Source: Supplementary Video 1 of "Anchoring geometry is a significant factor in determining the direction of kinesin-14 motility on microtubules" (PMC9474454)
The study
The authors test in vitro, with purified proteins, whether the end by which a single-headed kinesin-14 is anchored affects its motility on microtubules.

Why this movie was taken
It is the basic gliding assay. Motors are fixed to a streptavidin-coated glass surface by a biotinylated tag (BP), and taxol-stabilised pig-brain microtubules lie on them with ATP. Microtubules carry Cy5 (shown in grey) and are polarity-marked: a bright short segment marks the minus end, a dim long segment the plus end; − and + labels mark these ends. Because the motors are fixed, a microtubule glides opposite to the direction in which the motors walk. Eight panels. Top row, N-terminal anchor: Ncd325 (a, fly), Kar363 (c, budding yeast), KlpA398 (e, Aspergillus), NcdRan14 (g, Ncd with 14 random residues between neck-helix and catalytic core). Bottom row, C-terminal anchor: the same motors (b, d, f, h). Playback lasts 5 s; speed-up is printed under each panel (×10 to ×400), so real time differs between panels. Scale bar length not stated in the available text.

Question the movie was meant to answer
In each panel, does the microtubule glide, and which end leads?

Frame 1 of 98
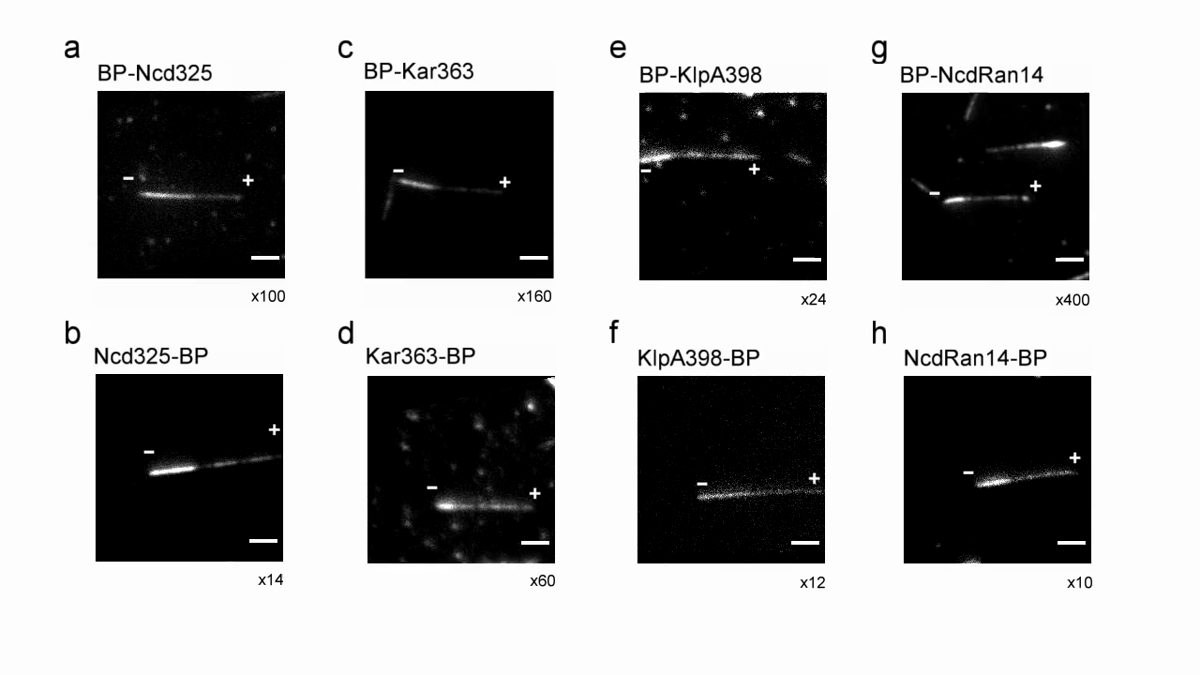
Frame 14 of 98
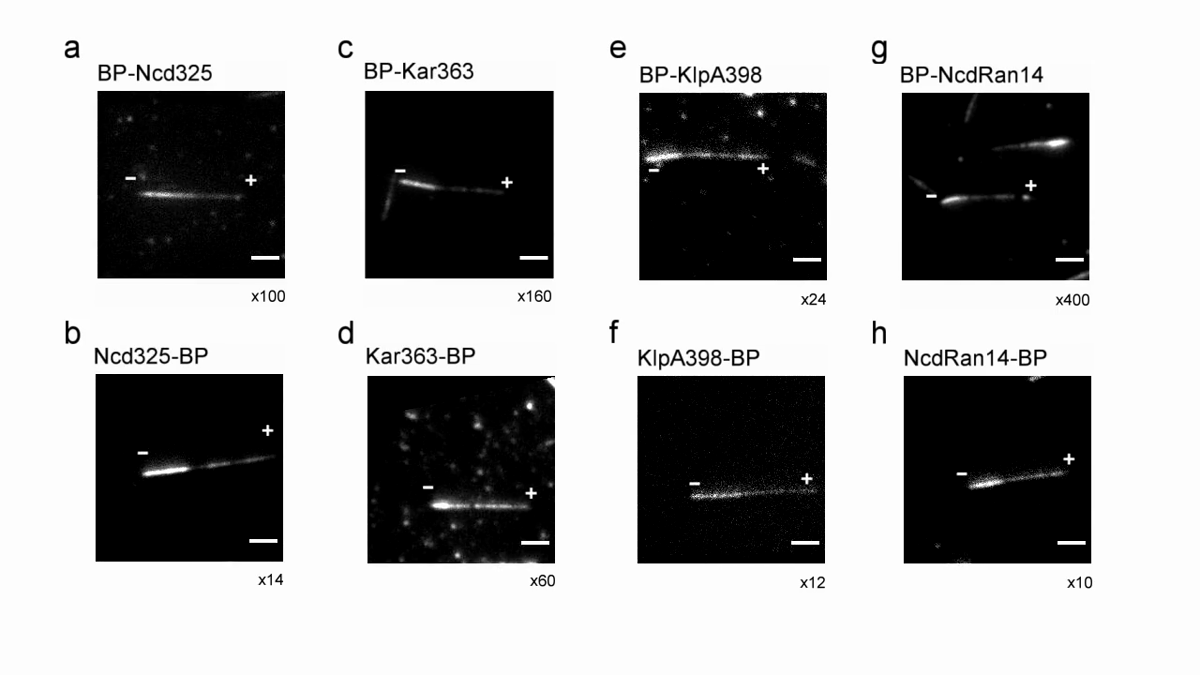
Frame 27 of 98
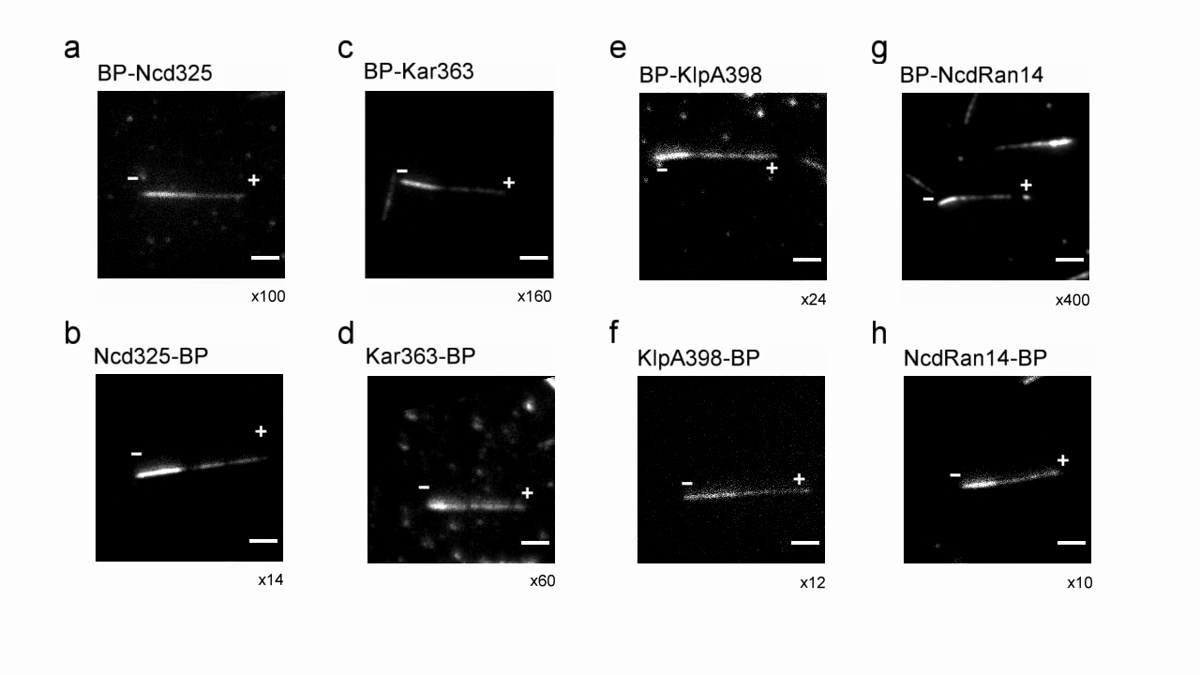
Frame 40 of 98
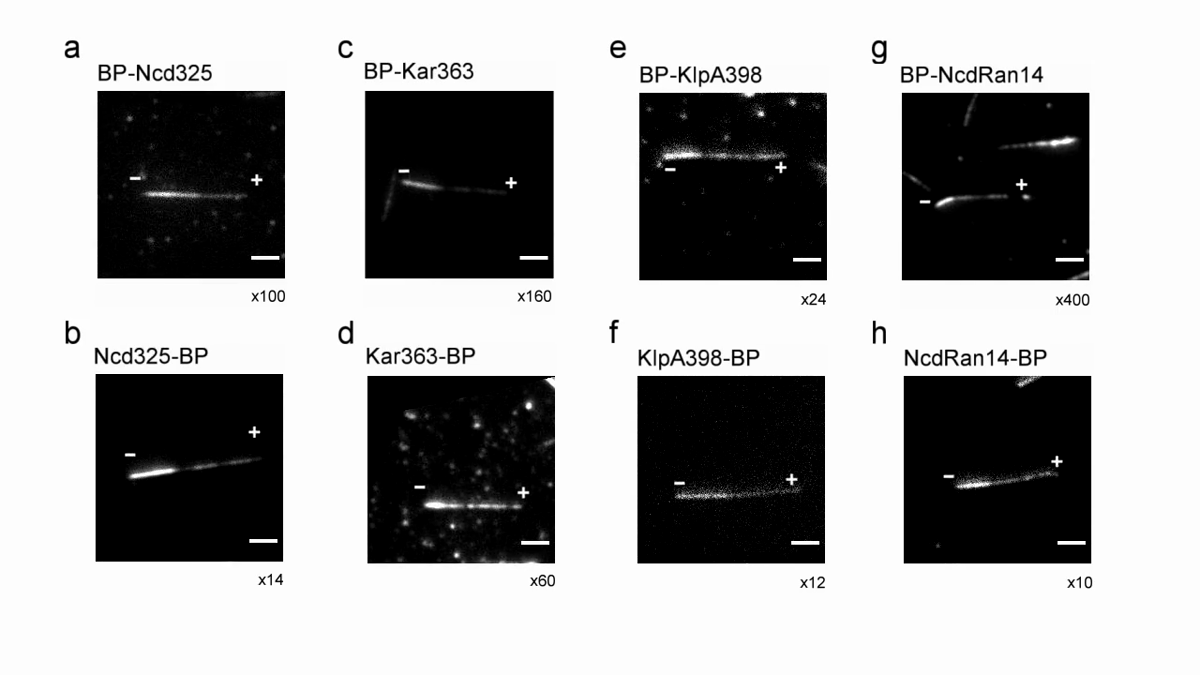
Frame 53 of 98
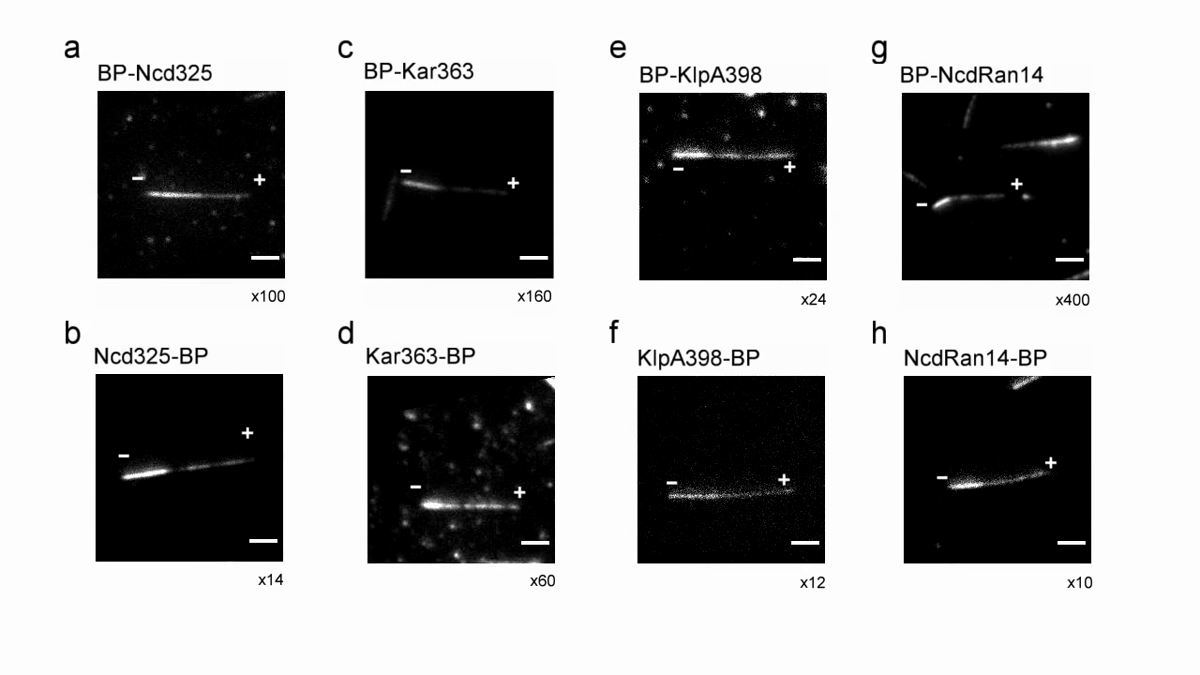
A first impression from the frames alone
C-terminal anchoring brings Ncd, NcdRan14 and KlpA to similar speeds, while N-terminal anchoring spreads the four motors widely. Seen: dividing each labelled filament's displacement by its printed speed-up, and assuming equal scale bars, Ncd325-BP, NcdRan14-BP and KlpA398-BP fall within about 1.5-fold of one another. Only Kar363-BP is much slower, by at least sixfold. With N-terminal anchors, KlpA398 is over tenfold faster than Ncd325 and several tens of times faster than Kar363 or NcdRan14. Inference: the plus-end mode may report a core property shared by Ncd and KlpA, while the neck route, or drag from it, may create most of the differences between motors. Kar3's core or its C-terminal attachment would be separately slow. This goes beyond a simple reversal of direction, but each value comes from one filament.

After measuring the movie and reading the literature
Rear-anchored kinesin-14s glide at similar speeds, except Kar3
Held by the C-terminus, three of four tested motors (Ncd, its mutant and KlpA) push microtubules at nearly the same speed, while held by the N-terminus the four differ up to a hundredfold; the paper's own table already gives these speeds, and why they differ is untested.

First, what is missing: nobody matched motor density, measured ATPase, or obtained C-anchored Kar3 and KlpA speeds on beads. The cause of the pattern is therefore untested.

Kinesin-14 motors normally pull with their N-terminal neck. The movie asks what single heads do when held by the other end. The first reader noticed that C-anchored Ncd, NcdRan14 and KlpA glide microtubules at similar speeds, while N-anchored speeds scatter.

The pattern is seen. All panels share one scale. Tracking gives 52, 72 and 71 nm/s for those three and 6.8 for Kar3; N-anchored speeds are 2.5 (Ncd), 1.4 (Kar3), 41.7 (KlpA) and 0.84 (NcdRan14). Drift is half a pixel at most. Populations of 51-110 filaments agree: 50, 65, 64 and 7 against 5, 0.4, 40 and 2 (Table 1). Two movie filaments are atypical, so KlpA is eightfold faster than Ncd, not over tenfold. Against this, the example kymographs in Fig. 2, read by eye, put KlpA near 100 nm/s with either anchor and widen the C cluster to twofold. They lie outside the paper's own histograms, and I could not resolve why.

The paper tabulates and plots the speeds, and already argues that the neck-mimic amplifies a plus-end bias of the core. The spread comparison itself is not stated, but it is soft: three of four constructs cluster, from two of three wild-type cores. Among wild types the range is 20-fold versus 9-fold, with the same ranking. A kinesin-1 core on Ncd's neck-mimic reaches only 10 nm/s. A shared core speed is not established.

The neck half is better supported, in one core: interrupting the neck changes N-anchored Ncd from -5 to +0.4 nm/s, C-anchored Ncd only from 50 to 65. Drag is an inference. On quantum dots the N-anchored range falls to 7.4-fold, and slower gliders gain more in six of six constructs, but excluded short runs, unmatched motor number and a shared denominator could give the same trend.

Kar3 is slow for unknown reasons. Its C-terminal neck-mimic is only 8 residues, against 17 in Ncd and 16 in KlpA, so its attachment may matter; yet it is also slowest of the wild types when N-anchored. Gelsolin-anchored single traces keep the order Ncd about equal to KlpA, above Kar3, by eye.

Verdict: observation confirmed, interpretation partly supported, essentially in the source paper. The deciding experiment is gliding speed against measured density, with ATPase, for both anchors of each core.

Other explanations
Probabilities overlap, since several can act together.
A. Common C-mode property of the Ncd and KlpA cores (about 20%). For: 50 vs 64 nm/s; gelsolin arrows about 33 vs 29. Against: two cores only; Kar3 7 and kinesin-1 core 10; changing Ncd's anchor from avi-tag to gelsolin shifts 50 to 65, as much as the whole cluster spans.
B. Chance agreement of few constructs (about 35% for the cluster). For: wild types 20- vs 9-fold only, same rank Kar3 < Ncd < KlpA for both anchors. Against: NcdRan14 difference is large and within one core.
C. Motor density, activity or preparation (about 20% as main cause). For: 0.5-1 uM loading, density not measured; N- and C-linked NcdRan14 came from different vectors. Against: N slower than C for both constructs testable on QDs, but that is also unmatched.
D. Kar3 slow because of its C-terminal attachment (about 30%). For: its neck-mimic is 8 residues with nothing beyond, against 17 plus 15 in Ncd and 16 in KlpA (Fig. 1b). Against: Kar3 is also slowest wild type when N-anchored; nKn664-BP has the long Ncd mimic and is slow. Kar363-Gel is also slower (arrow about 15 vs 29-33), which argues against the avi-tag but not the short mimic.
E. Scale, speed-label or drift artefact in movie 1 (<3%): checks, agreement with Table 1.

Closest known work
NEAREST: PMC9474454 (source, opened): same data, nearly the same mechanism. Left as new: only the comparison of spread and of its two tables.
PMC2922096 (opened, commentary): flexible inserts at the Ncd head-tail junction and lever length control coupling and sliding speed (citing Endres et al., not opened). Same idea that the neck sets N-anchored speed; no C-anchored comparison.
PMC5992172 (passages read): anchorage changes Ncd speed, 270 to 60 nm/s when the tail slips; different variable.
PMC5216134 (passages read): N-anchored dimeric KlpA glides at 287-309 nm/s; dimer, no C anchor.
PMC2906495 (passages read): NcdT436S hydrolyses ATP faster but glides slower; warns against reading core rate from speed.
PMC11055046 (passages read): model of KlpA/GiKIN14a direction; passages found do not treat C-anchored monomers.

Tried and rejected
My own earlier reading that KlpA-Gel (about 29 nm/s from the 10-s arrow) is half of Ncd325-Gel, so the match depends on anchor: withdrawn. The same arrow method gives only about 33 for the Fig. 4d trace whose fit is 55, so arrows read low; arrow to arrow, Ncd and KlpA match (33 vs 29) and Kar3 is about half (15). All by eye, n=1 each.
Scale, label, drift artefact: rejected. One C speed for all cores: rejected by Kar363-BP and nKn664-BP. 'KlpA over tenfold faster than Ncd' as a population claim: 8-fold in Table 1. A neck-helix brake on C-anchored Ncd (50 vs 65): t 9.8 in gliding, 2.4 on QDs, no preparation-level replicates, and Ncd325-Gel with an intact neck also reaches 65; not pursued. Movie 3 tracking first caught the panel edge, redone. Seven searches found no other N- versus C-anchored speed comparison of native monomeric kinesin-14s.

